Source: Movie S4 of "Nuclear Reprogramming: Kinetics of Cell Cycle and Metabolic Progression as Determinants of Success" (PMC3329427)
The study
The authors make mouse embryos by somatic cell nuclear transfer (NT, cumulus cell donors) or, as fertilized controls, by intracytoplasmic sperm injection (ICSI). They film them in culture (α-MEM, 37°C), time each cell division, inspect the divisions and follow development towards the blastocyst.

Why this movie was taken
It is one individual example from the time-lapse recordings used to inspect cell divisions. The file is a small single view, apparently a crop around one embryo. The caption does not say whether it is NT or ICSI. The early part is bright field (580/10 nm filter); the later part is confocal fluorescence of histone H2b-GFP (green), which marks chromatin and so shows nuclei and chromosomes. In the methods, the switch is at about 48 h post activation, recording continues to about 96 h, images are 20 min apart, and fluorescence sections are 5 µm apart. Exact start and end times for this file and a scale bar are not given.

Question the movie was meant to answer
How do the cells and nuclei of this embryo behave during its early divisions?

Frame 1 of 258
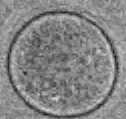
The embryo is at the one-cell stage: one large, round cell with smooth edges and granular cytoplasm fills the view, with no cleavage furrow. The sharp outline is probably the plasma membrane, and the faint arc outside it may be the zona pellucida, the glycoprotein coat that holds the blastomeres together. I cannot pick out pronuclei or a polar body with confidence at this resolution, so neither the phase of the cell cycle nor the origin of the embryo can be read from this frame.

In a mouse embryo, activation releases the egg from meiotic arrest, nuclei form and replicate their DNA, and the first mitosis follows within about a day. Cleavage then partitions the stored egg cytoplasm into smaller cells without overall growth. Maternal products drive the first division, and the embryo's own genome takes over mainly at the two-cell stage, before compaction and blastocyst formation. An ICSI embryo starts with separate maternal and paternal pronuclei, whereas an NT embryo must reprogram a cumulus nucleus and build a working spindle around its chromosomes.

The recording tests whether these divisions are timely and accurate. Bright field reports only cell shape for now; H2b-GFP will later show whether each cell carries an intact nucleus and segregates its chromosomes evenly.

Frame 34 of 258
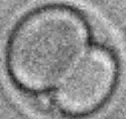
The embryo has completed its first cleavage: it is still one smooth, round cell at frame 16 and two cells at frame 17, with no further division after that. The furrow therefore forms and closes within a single 20 min interval, after hours of unchanged outline. Such a furrow is normally cut by an actomyosin ring positioned by the anaphase spindle, so mitosis probably occurred just before, though chromosome segregation cannot be judged here.

The daughters first lie as elongated ovals with deep clefts between them, then turn within the zona, become rounder and press along a broad contact. Adhesion and cortical relaxation after cytokinesis probably drive this; it is not compaction, which comes later. The clearer outer rim supports the zona reading. One blastomere covers about one and a half times its sister's area just after cleavage, when the two outlines lie apart, so the cleavage was probably unequal, although tilt could exaggerate the difference. A small body in the cleft may be a polar body or a fragment.

The roughly six hours without division fit the long mouse two-cell interphase, when genome activation normally occurs.

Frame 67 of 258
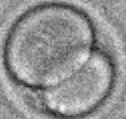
The embryo stays at the two-cell stage for another 11 h or so, making about 17 h since first cleavage, with no new furrow and no mitotic rounding. That is still within the usual mouse two-cell cycle of nearly a day. In other mouse embryos, DNA replication finishes in the first several hours and a long G2 follows, spanning the main wave of genome activation. These blastomeres are probably in that G2, but their nuclei are not resolved, so an arrest cannot yet be excluded.

The blastomeres settle slowly against each other. Their boundary becomes a continuous curve bowing toward the smaller cell, and the contact lengthens slightly, probably through E-cadherin adhesion and low cortical tension. The larger cell may bulge into its sister or partly overlie it. Both keep distinct, rounded outer surfaces, so this is not compaction.

The small body in the cleft stretches and then fades; it may have shifted out of focus or be degenerating, and the blastomeres show no sign of fragmenting.

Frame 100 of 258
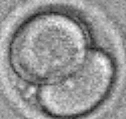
The larger blastomere has entered the second cleavage ahead of its sister, giving a three-cell embryo. Through frame 92 it keeps one smooth outline. At frame 93 it turns lumpy and indented, as a cell does while cleaving, and at frame 94 a second rounded contour lies inside the old edge. The two contours persist to frame 100, as expected if two daughters overlap in depth, one partly above the other. The spindle was therefore probably tilted toward the viewing axis, which partly hides the furrow. Cytoplasmic retraction is unlikely, because the change is abrupt and both curved edges last.

This division comes about 25 h after first cleavage, near the usual length of the mouse two-cell cycle, and it argues against arrest in this cell. The sister shows no furrow at least 140 min later; modest asynchrony is common in normal embryos, so this alone is not a defect. Chromosome segregation remains unseen.

Small bodies are clear again in the cleft, so the earlier fading was probably a shift in position or focus rather than degeneration.

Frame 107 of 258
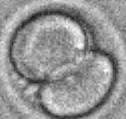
The embryo appears to stay at the three-cell stage: over these 140 min the undivided blastomere forms no cleavage furrow and keeps one smooth outer edge. Its sister's daughters probably still overlap in depth, since their two offset contours persist, which favours completed division over brief cytoplasmic retraction. The lag between sisters is now about 4 h or more. That is longer than is typical of normal two-cell embryos and could reflect a prolonged G2 or a delayed mitotic entry, but without chromatin I cannot tell which.

The activity is at the contact. The overlapping daughter's rounded edge bulges into the undivided cell through frame 103, then flattens from about frame 105. By frame 107 its rim is interrupted at the cleft and a pale band lies along the interface. The undivided cell may be stiffening and pushing back as it enters mitosis, or the cells may be sliding over one another. Because the sharpest change is in one frame, a small focus shift is also possible.

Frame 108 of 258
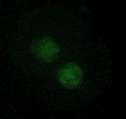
The visible nuclei are in interphase: H2b-GFP fills them diffusely, with no condensed chromosomes or metaphase plate, so neither blastomere is in mitosis. The signal appears because imaging switched modes, not because the cells just began making the histone.

The undivided blastomere has one round nucleus close to the cell contact, with darker patches that may be nucleoli. The chromatin of the larger blastomere's daughters lies near the middle of the pair and looks lopsided, a brighter part with a dimmer shoulder. Two daughter nuclei overlapping in depth, the dimmer one deeper, would look like this and fit the overlapping cell contours; a single lobed or tilted nucleus is possible, and a nucleus out of plane could be missed. Faint cytoplasmic signal outlines the cells but does not separate the overlapping daughters, so the three-cell reading stands mainly on the bright-field cleavage.

The undivided blastomere has now spent about 31 h at the two-cell stage, longer than the usual day or so, so it is delayed or arrested while its sister has already divided. No separate micronucleus is evident, but earlier chromosome segregation remains unseen.

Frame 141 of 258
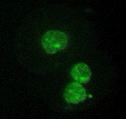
The smaller blastomere goes through mitosis and missegregates chromatin. Its nucleus is in interphase at frame 121; at frame 122 the chromosomes are condensed, with a separate group lying well away from the main mass. At frame 123 most form a plate-like bar from which a thin rod of chromatin still trails. At frame 124 anaphase is under way with a broken string of chromatin between the two sets, and by frame 125 two compact masses remain with fragments between them. Anaphase thus began with chromosomes still off the plate; in other mouse embryos the spindle checkpoint is too weak to enforce a metaphase arrest (PMC6811537). Misattached kinetochores or unresolved DNA damage could cause this. The sets decondense into rounded nuclei, but pieces stay outside beside one nucleus, probably as micronuclei, so aneuploidy is likely.

The two nuclei then move together until they touch. Faint cytoplasmic signal still gives this blastomere one rounded outline with no cleft between its nuclei, so cytokinesis probably failed or reversed, leaving a binucleate cell.

This mitosis comes about 35 h after first cleavage and 10 h after the sister's. In the sister's territory a two-lobed chromatin mass resolves into one sharp interphase nucleus with a dim glow behind it, as two nuclei sliding past each other in depth would. Such errors do not by themselves identify NT or ICSI.

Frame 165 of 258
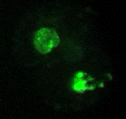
The missegregating cell's two nuclei now enter mitosis together, about 12 h after their telophase. They press together, H2b-GFP resolves into prophase-like threads and rims in both at frame 161, and from frame 162 the chromatin is one condensed mass. This favours failed cytokinesis: a binucleate cell pooling two chromosome sets, perhaps on one spindle. Two synchronous, overlapping cells remain possible, although the faint cytoplasmic outline shows no cleft. Arms and detached clumps trail to one side, probably unaligned chromosomes plus the earlier micronuclear fragments. In mouse embryos made binucleate, only about a third of divisions were free of visible segregation defects (PMC6811537), so this one is also at risk.

The dimmer nucleus in the other half of the embryo slides out from behind the notched one and divides as well, about 20 h after the cleavage that made it. Its chromosomes are condensed at frame 152 and lie as scattered clumps through frame 156, with no plate. At frame 157 there are two small, dim masses, and from frame 159 diffuse patches. This is probably a disordered mitosis that ended in division, with the products moving deeper; whether the sets are equal cannot be read. The notched nucleus itself stays in interphase, now about 24 h after its cell was born.

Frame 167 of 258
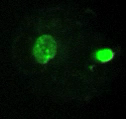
The chromosomes of the missegregating cell scatter and are then gathered into one compact mass. At frame 166, H2b-GFP marks roughly ten separate clumps of unequal size with no plate or two opposing sets. Only 20 min later, nearly all the chromatin is a dense, smooth oval lying toward the embryo's edge. This fits a disorganised prometaphase in which microtubules and motors finally draw the chromosomes together, perhaps into a crowded, tilted metaphase plate. That the pooled chromatin forms one body further favours a single binucleate cell.

A collapse without segregation (mitotic exit, or pyknosis in a dying cell) could look similar, and a second set could lie out of plane. Anaphase therefore cannot be claimed yet. One small piece stays outside the mass, probably an unaligned chromosome or an acentric fragment that the spindle cannot capture; most of the earlier stray clumps seem to have been recovered.

The notched nucleus changes outline slightly but stays in interphase, so this mitosis is not shared by its neighbour.

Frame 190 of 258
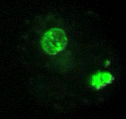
The missegregating cell leaves mitosis with its visible chromatin in one nucleus, then condenses it again. The compact mass decondenses within 80 min into a single round nucleus, so pyknosis at frame 167 is now unlikely. This nucleus carries about as much summed H2b-GFP as the two earlier nuclei together, and no second set appears, which suggests mitotic exit without segregation and probably a polyploid nucleus. New histone synthesis and saturation keep this from proving ploidy. A small piece stays outside, probably as a micronucleus.

The cytoplasm partitions even so. The nucleus sits in a lobe at the embryo's edge, and by about frame 170 an indentation marks this lobe off from the rest of the cell, which contains no nucleus in the imaged depth. The cell is probably cutting off a chromatin-free daughter or fragment, with furrowing uncoupled from segregation.

The nucleus keeps interphase texture through frame 183, compacts by frame 185, spreads into an irregular, elongated cluster at frames 187-189, and forms two dense, touching clumps with a detached piece by frame 190. This may be another disordered mitosis, but it comes only about five hours after the last exit, short for a mouse cleavage cycle, so apoptotic condensation is a serious alternative.

The notched nucleus rounds up and shows coarser strands and a sharper rim by frame 190, perhaps early prophase or heterochromatin reorganisation.

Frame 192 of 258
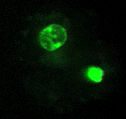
The missegregating cell draws its condensed chromatin into one body and still does not separate it. The two touching H2b-GFP clumps have become a single, slightly indented oval by frame 191 and a rounder, smooth mass by frame 192, which also turns and shifts. Spindle microtubules and motors are probably gathering the chromosomes, as in the scatter and gathering of frames 166–167, after which the chromatin decondensed. Gathering favours a second disordered mitosis over nuclear fragmentation, but pyknosis can also round chromatin up, and the saturated signal hides any chromosome arms or plate. Decondensation is still the deciding test.

The detached piece lies apart at frame 191 and is gone at frame 192. The spindle may have captured it, or it may have left the focal plane, so the cell cannot be said to have recovered it.

The notched nucleus keeps an intact rim, fine strands and peripheral heterochromatin without condensing further, which weakens my early-prophase suggestion. That cell probably remains in interphase, delayed or arrested.

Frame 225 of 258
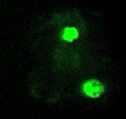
The missegregating cell exits mitosis a second time without visibly dividing its chromatin. The compact mass swells into one round body within about 100 min; from about frame 209 dark patches, probably nucleoli, break up the H2b-GFP, and it remains a single interphase-like nucleus at frame 225. This favours mitosis over the apoptotic fragmentation I considered, and probably leaves the nucleus more polyploid if DNA was replicated between mitoses. The nucleus stays small and very bright, so decondensation seems incomplete and later death cannot be excluded.

Beside it, a dark gap at frame 193 separates the chromatin-bearing cell from a rounded neighbour whose faint cytoplasm contains no nucleus, so the cytoplasm has divided although the chromatin has not. This chromatin-free cell later shows only a dim, uneven rim.

The formerly notched nucleus at last leaves interphase, about 36-38 h into fluorescence and some 41 h after its cell was born. It keeps its rim until about frame 214, shrinks into coarse clumps by frame 219, and is one dense mass by frame 222. Such stepwise condensation fits prophase, then prometaphase or a metaphase plate, so this cell may have been delayed rather than arrested. Pyknosis could look alike; segregation or decondensation would favour mitosis.

A dim, rounded nucleus lies between the two bright ones, probably a deeper product of the disordered mitosis at frames 152-157.

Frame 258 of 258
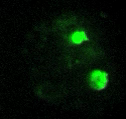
The embryo ends the recording arrested, with no sign of a further division in about 11 h. The formerly notched nucleus remains a dense, saturated H2b-GFP mass of nearly constant size, becoming only slightly elongated and ending with a pointed side lobe. Earlier in this embryo the smaller blastomere passed from interphase to telophase in about 80 min, so my reading of prophase moving normally into metaphase now looks wrong. A checkpoint arrest of this length is unlikely, because the checkpoint is weak in early mouse embryos (PMC6811537), so the chromatin has more probably become pyknotic in a dying cell. A caspase or membrane-integrity marker would test this.

The missegregating cell's nucleus stays interphase-like, small and patchy, without another mitosis. It was probably too damaged or abnormal in ploidy to continue cycling. Its nucleus-free neighbour still shows no nucleus. The dim nucleus between the two bright ones becomes uneven, with a bright crescent at frame 228, then fades and leaves faint specks by frame 250, which may be fragmenting chromatin or autofluorescent debris.

About 80 h after first cleavage, fertilized embryos of the same study have formed blastocysts; this one has two bright nuclei, a few dim, deeper patches and no cavity. Repeated failed segregation probably contributed, but does not identify NT or ICSI.

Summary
Cleavage should partition egg cytoplasm while each spindle gives every daughter one complete genome. In this embryo cells kept cycling, but segregation failed and became uncoupled from division of the cytoplasm. The egg cleaved, somewhat unequally, at about 5 h of recording. The larger blastomere divided at about 31 h, giving overlapping daughters. The smaller one entered mitosis only at about 40 h, began anaphase with chromosomes off the plate, left fragments behind and probably became binucleate. One daughter of the larger blastomere divided at about 50-52 h from scattered chromosomes. The binucleate cell's nuclei condensed together at about 53-55 h; their chromatin scattered, gathered and re-formed one nucleus by about 57 h, while the cytoplasm cut off a nucleus-free cell. That nucleus condensed again at about 61-64 h and returned to one small nucleus. The other, notched nucleus stayed in interphase until about 71 h, then became a dense mass that never separated. At about 86 h there are two bright nuclei, a few dim ones and no blastocyst. Arrest is likely, and at least one cell may be dying.

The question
The movie answers it partly. Frames 16-17 and 92-94 show the first two cleavages, but no chromatin. Frames 122-125 show abnormal segregation most clearly: a detached chromosome group, a trailing rod, then a chromatin string in anaphase. The pieces left outside a daughter nucleus are probably micronuclei. Frames 152-157 show a second disordered mitosis, in a deeper cell. Frames 161-171 and 184-209 show two condensation cycles ending in one visible nucleus, and frame 193 shows a nucleus-free cell beside it. The notched nucleus stays in interphase until about frame 214, then remains condensed to frame 258, so the cells are strongly asynchronous. In other mouse embryos, micronuclei at the early divisions cut blastocyst formation from 96% to 29% (PMC6972754), which fits this outcome. Exact cell number and ploidy stay uncertain, because cytoplasm outlines cells only faintly and deeper nuclei are dim. The movie cannot identify NT or ICSI, or assess the first two divisions' chromosome segregation.

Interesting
1. Two daughter nuclei condense together into one chromatin mass, and when the cytoplasm divides all visible chromatin stays in one cell (frames 141-193). Failed cytokinesis, perhaps because trapped chromatin blocked abscission, could have made a binucleate cell whose next furrow formed without segregation. The re-formed nucleus carries about as much H2b-GFP as the two before it. Confidence is moderate. A membrane reporter and tubulin with full z-stacks would test it, and single-nucleus sequencing or chromosome FISH would measure ploidy.

2. The resulting nucleus condenses again only about five hours after decondensing (frames 171-190). This could be mitotic slippage followed by re-entry with little DNA replication, or abnormal condensation in a dying cell. Confidence is low to moderate. A replication reporter such as PCNA, with cyclin B1, tubulin and caspase reporters, would separate these.

3. The notched nucleus, with a bright H2b-GFP focus beside its notch, waits about 41 h from the cleavage that made its cell before condensing, then stays dense for about 12 h, whereas its probable sister nucleus entered mitosis after about 20 h. Damage or chromosome loss at the second cleavage may have delayed it, followed by death. The link is speculative, and phototoxicity is possible. Imaging H2b-GFP from the one-cell stage, γH2AX staining, a caspase reporter and unilluminated siblings would test this.

